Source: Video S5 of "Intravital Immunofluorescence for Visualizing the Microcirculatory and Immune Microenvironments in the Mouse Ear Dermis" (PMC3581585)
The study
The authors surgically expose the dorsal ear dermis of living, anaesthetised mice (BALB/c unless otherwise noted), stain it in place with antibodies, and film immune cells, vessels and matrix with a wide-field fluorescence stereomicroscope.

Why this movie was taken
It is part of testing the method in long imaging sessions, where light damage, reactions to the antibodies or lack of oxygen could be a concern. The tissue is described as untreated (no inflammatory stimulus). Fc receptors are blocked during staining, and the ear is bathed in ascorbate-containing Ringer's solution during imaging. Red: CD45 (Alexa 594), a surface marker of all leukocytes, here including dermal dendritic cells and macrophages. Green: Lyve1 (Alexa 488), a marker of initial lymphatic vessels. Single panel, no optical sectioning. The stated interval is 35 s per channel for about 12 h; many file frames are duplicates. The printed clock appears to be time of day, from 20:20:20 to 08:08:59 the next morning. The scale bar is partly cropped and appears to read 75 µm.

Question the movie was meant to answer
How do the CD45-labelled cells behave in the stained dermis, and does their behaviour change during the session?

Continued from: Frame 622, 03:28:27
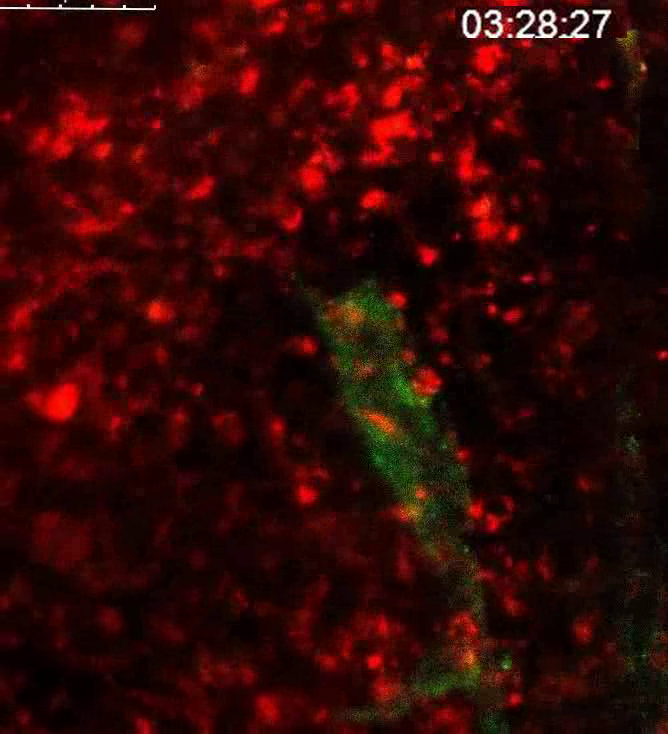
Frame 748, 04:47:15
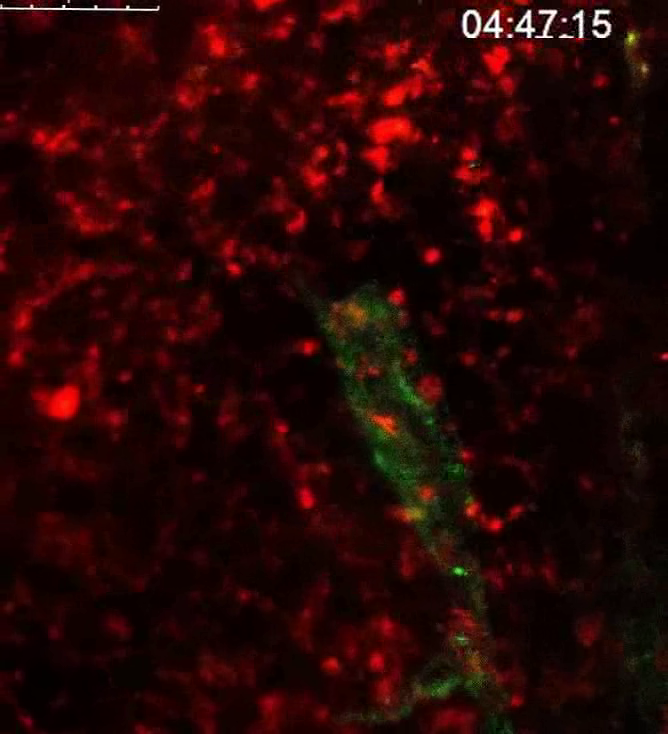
The Lyve1-bright body now descends the lymphatic. It leaves the upper right wall at about 03:30, pauses and partly retreats, then moves about 60 µm toward the side branch between 03:52 and 04:20, resting for about ten minutes on the way. It turns back briefly and is descending again at the end. A second such body shifts by 10–20 µm in the lower vessel. Both stay within the vessel outline while CD45-positive neighbours keep their places, so noise or fixed clusters cannot explain them. Leukocytes patrolling the lumen, with Lyve1 label and little CD45, are a plausible guess; labelled debris is less likely given pauses and reversals.

Most CD45-positive cells stay anchored, but one left of the blunt end changes sharply. Its compact body breaks into a ragged patch by 03:42, becomes an upright streak by 03:55 and fades, while the cell beside the nearby wall stays crisp. It may have spread thin, moved deeper or died; no exit path is visible.

The cell above the blunt end becomes upright and elongated, so its compact shape was not lasting injury-like rounding. The curved strand at the right wall returns, making a pure focus effect less likely.

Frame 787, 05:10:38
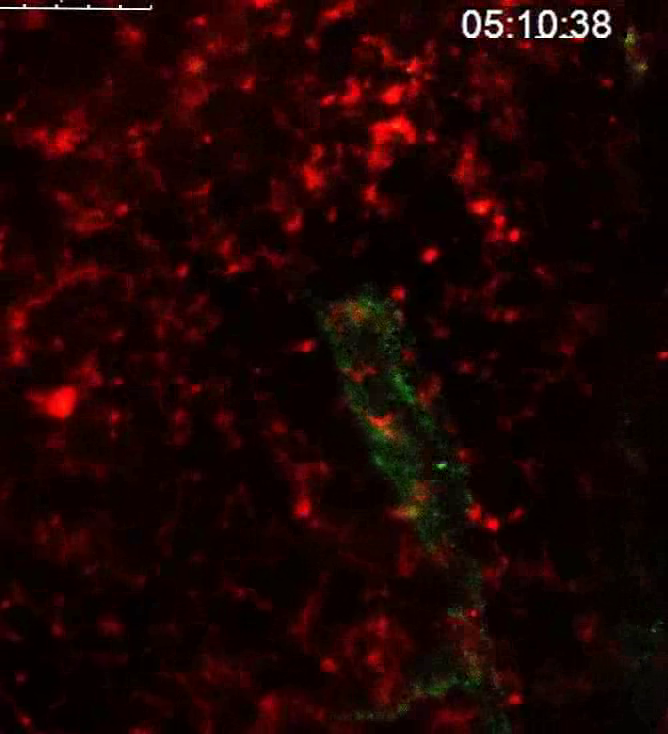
The Lyve1-bright body reverses and runs back up the lymphatic while the CD45-positive leukocytes hold their stations. It reaches its lowest point in the narrower lower vessel at about 04:52–04:54, hovers, then from about 05:00 climbs some 50 µm in ten minutes, near 5 µm/min. That is close to the 4–5 µm/min reported for dendritic and T cells in skin (PMC8161367). It passes CD45-positive neighbours that stay still, so tissue drift is not the cause. Active crawling in or along the vessel is the best guess; its faint CD45 leaves its identity open. The second Lyve1-bright body also moves upward in the lower vessel.

In the crowd above the lymphatic, a broad CD45-positive body and the piece beneath it become an arch, its downward limb clearest by about 05:07. To the right, an upright cell tilts and ends as an oblique chain of spots. Nearby round cells barely change, so local probing is plausible, although touching cells could look the same.

A rounded cell on the right wall becomes fainter and more ragged without visibly entering. The tapered tip and second lymphatic dim along with the main vessel, so regression is unlikely.

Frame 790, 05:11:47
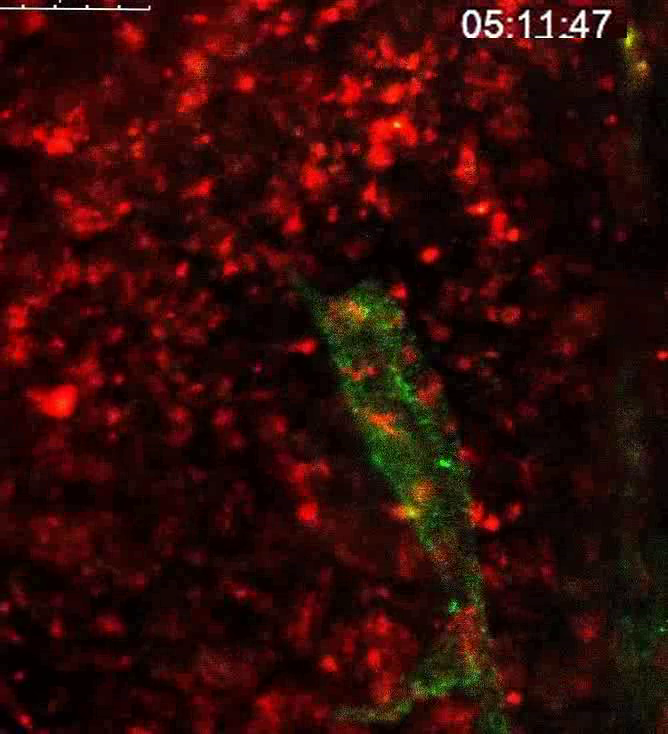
The leukocytes did not measurably move or multiply in these 69 seconds. CD45 and Lyve1 brighten together across cells, vessels and background, too fast and too widespread for recruitment or new antigen expression. A change in exposure or display gain, perhaps with a compression refresh, is the likely cause. Unlike the earlier jumps, Lyve1 rises too: the lymphatic's tapered tip, side branch and second vessel reappear, confirming that their dimming was not regression.

The brighter signal also tests recent shape readings. The arch-like CD45-positive body above the lymphatic now looks like a filled mass with a broad piece beneath, and the ragged cell at the right wall looks rounder and fuller. The arch and the wall cell's apparent flattening may therefore have partly reflected lost dim signal rather than remodelling. A curved band far left of the vessel resolves into separate patches, so it was probably not one long process. Cells overlapping the wall keep their places, and no lymphatic entry is evident.

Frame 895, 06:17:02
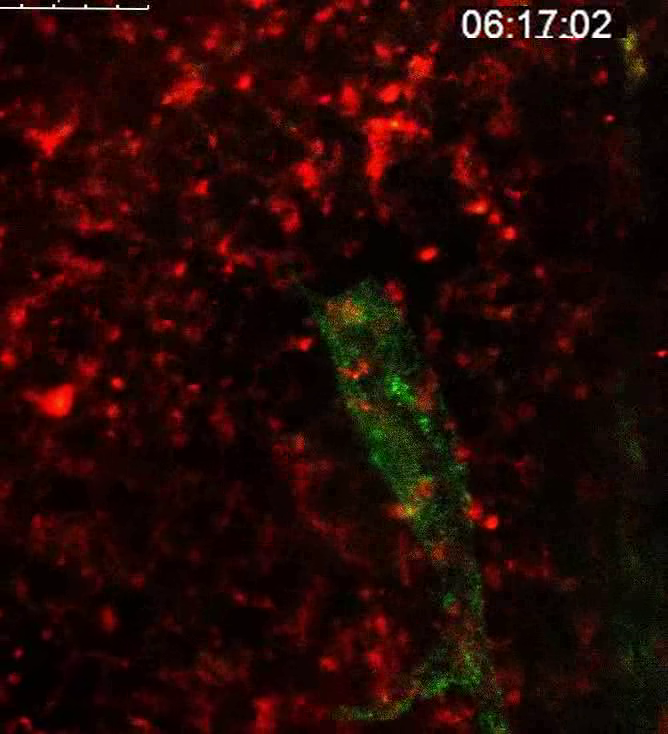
The Lyve1-bright body completes its return, climbing from mid-vessel to the right wall near the CD45-positive wall cell by about 05:19 and moving closer to the blunt end by about 05:37. Over two hours it has therefore gone down the lymphatic and back, which suits a patrolling cell. Afterwards several bright puncta share the upper vessel, so I cannot follow one with confidence. Others stay fixed along an inner line near the right wall, perhaps a fold or clustered antibody-bound Lyve1.

Most CD45-positive leukocytes remain resident, but one overlapping mid-vessel changes abruptly. Its oblique body stays bright until about 05:41, loses more than half its visible area by 05:44, and leaves a small spot that fades after 05:58. Neighbours persist, so bleaching or gain is a poor explanation. It may have retracted, flattened or moved deeper; no path shows it entering the vessel or travelling along it.

In the crowd above the vessel, the filled mass ends as a bar with a downward limb. Farther left, a rounded patch becomes a star with two arms by about 06:11. Spreading would fit, but a field-wide CD45 surge at about 05:51–05:55 complicates the change.

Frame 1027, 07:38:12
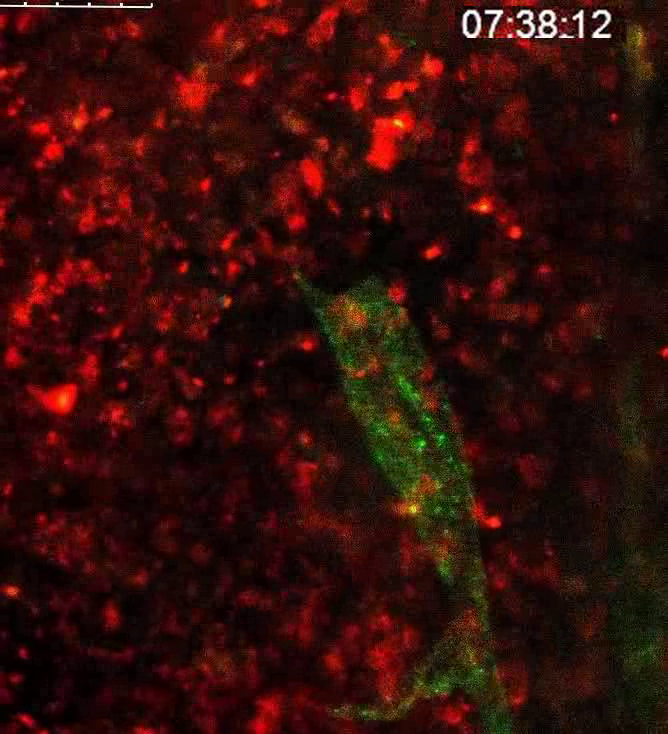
Lyve1-bright bodies still move inside the lymphatic eleven hours in. One climbs toward the blunt end, reaching it by about 07:22, then turns and descends about 50 µm in nine minutes from about 07:28, near 5 µm/min, while the CD45-positive cells beside it stay in place. Movement so late shows that some behaviour continues, and if this is a living cell it argues against general arrest. Its identity remains a guess. Other puncta stay along the inner line near the right wall, so those are probably wall-associated.

The resident CD45-positive leukocytes remain anchored and change shape locally. Far left, the star-shaped patch breaks up between 06:44 and 06:57, leaving a compact body below a row of smaller patches that persists to the end. The gaps stay open as overall signal rises, so fading alone is a poor explanation; touching cells may have moved apart, or one cell retracted its arms.

Above the vessel, the bar with a downward limb thickens into a block as its right arm weakens after about 07:15. The arm had dimmed and recovered once before, so reversible probing or focus is likelier than permanent loss. The triangular cell left of the vessel barely changes. No recruitment is evident.

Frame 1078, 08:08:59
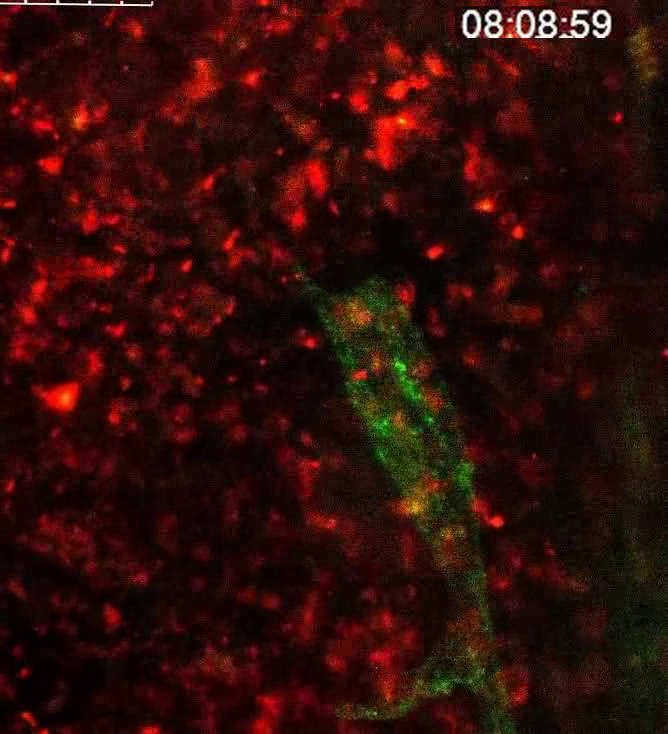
The resident leukocytes finish the session nearly twelve hours in, still anchored and still reshaping locally. Above the lymphatic's blunt end, the CD45-positive block shows a stronger rightward arm by about 08:04 and keeps it to the end. The weakened arm was therefore not a lasting retraction: one cell may be probing, or touching neighbours may be shifting. At the upper vessel, a faint curved CD45-positive streak condenses by about 07:59 into a short, compact body without advancing. The triangular cell left of the vessel stays put, and a small spot farther left fades without a path.

At least one mobile Lyve1-bright body probably heads toward the blunt end again, while other puncta persist along the inner line near the right wall, favouring a fold or clustered label there.

Across the night, no recruitment wave, mass rounding or entry of a CD45-positive cell into the lymphatic appears. Most labelled leukocytes are sedentary, one small cell crawled, and Lyve1-bright bodies patrolled the vessel. That suggests no obvious damage response. It does not prove health: still cells could be immobilised, and newcomers lacking CD45 label would be missed.

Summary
Resident dermal leukocytes, probably mostly macrophages and dendritic cells, share the ear matrix with initial lymphatics that drain fluid and migrating cells. Over nearly twelve hours, the Lyve1-positive lymphatic keeps its course and side branch. Its loss at 21:46 and recovery by 22:20 fit focus or gain changes rather than regression.

Most CD45-positive cells stay anchored: traceable spots typically shift about 1 µm in 15 minutes, in every hour after 21:46. Several change shape without travelling. One small CD45-positive body left of the vessel does crawl, about 20 µm from 00:41 to 01:01 and about 9 µm more by 01:28.

The liveliest behaviour lies within the lymphatic outline. Small Lyve1-bright bodies with little CD45 move along it, first clearly at 22:58–23:06 and repeatedly from about 01:30. One descends, pauses and returns between 03:30 and 05:19, at up to about 5 µm/min. Pauses and reversals suggest patrolling cells, though labelled debris is not excluded.

In the crowd left of the vessel, many patches cannot be matched all night. Whole-field CD45 jumps (23:36–23:37, 01:28–01:29 and 05:10–05:11) each occur within 69 seconds and are probably gain changes. No recruitment wave or entry of a CD45-positive cell is seen.

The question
The movie answers this partly. Labelled cells mostly stay in place and change shape, one crawls, and there is no evident swarming, mass rounding or directed movement to the lymphatic. Compare 22:20–22:50 for stable positions, 00:41–01:28 for crawling, and 03:52–05:19 for travel along the lymphatic.

The CD45 pattern becomes somewhat less stable between about 22:15 and 23:15, then changes at a similar pace to the end, with no late arrest. Focus and brightness also change in that first period, so I cannot assign the shift to light, antibody or low oxygen. Continued movement near 07:30 supports the method but does not prove viability. Unlabelled newcomers, overlapping cells and the absence of an unstained or low-light control limit the answer.

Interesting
1. Lyve1-bright bodies move up and down the lymphatic, pausing beside wall cells. In other work leukocytes patrol lymphatic capillaries for hours (PMC8161367). These could be luminal leukocytes carrying Lyve1 label, or labelled debris. I am confident of the movement, not of identity or depth. Optical sectioning with a luminal tracer, a Prox1 reporter and a leukocyte reporter would decide.

2. Leukocytes differ in stability. The compact, later triangular cell left of the vessel stays in place from 23:37 to 08:08 while others remodel and one crawls. It could be a fixed macrophage beside probing dendritic cells, or an injured cell. I am confident it persists, but not of its identity. Confocal imaging of CX3CR1 or CD11c reporters with a viability dye would test this.

3. Several CD45-positive cells overlap the lymphatic for hours, and one at mid-vessel shrinks abruptly between 05:41 and 05:44 while neighbours persist. Other Lyve1 puncta stay fixed along an inner line near the right wall, probably a fold or clustered label. I am confident of the overlap, but not of depth or cause. Optical sectioning, and Fab fragments compared with whole antibody, would test these.

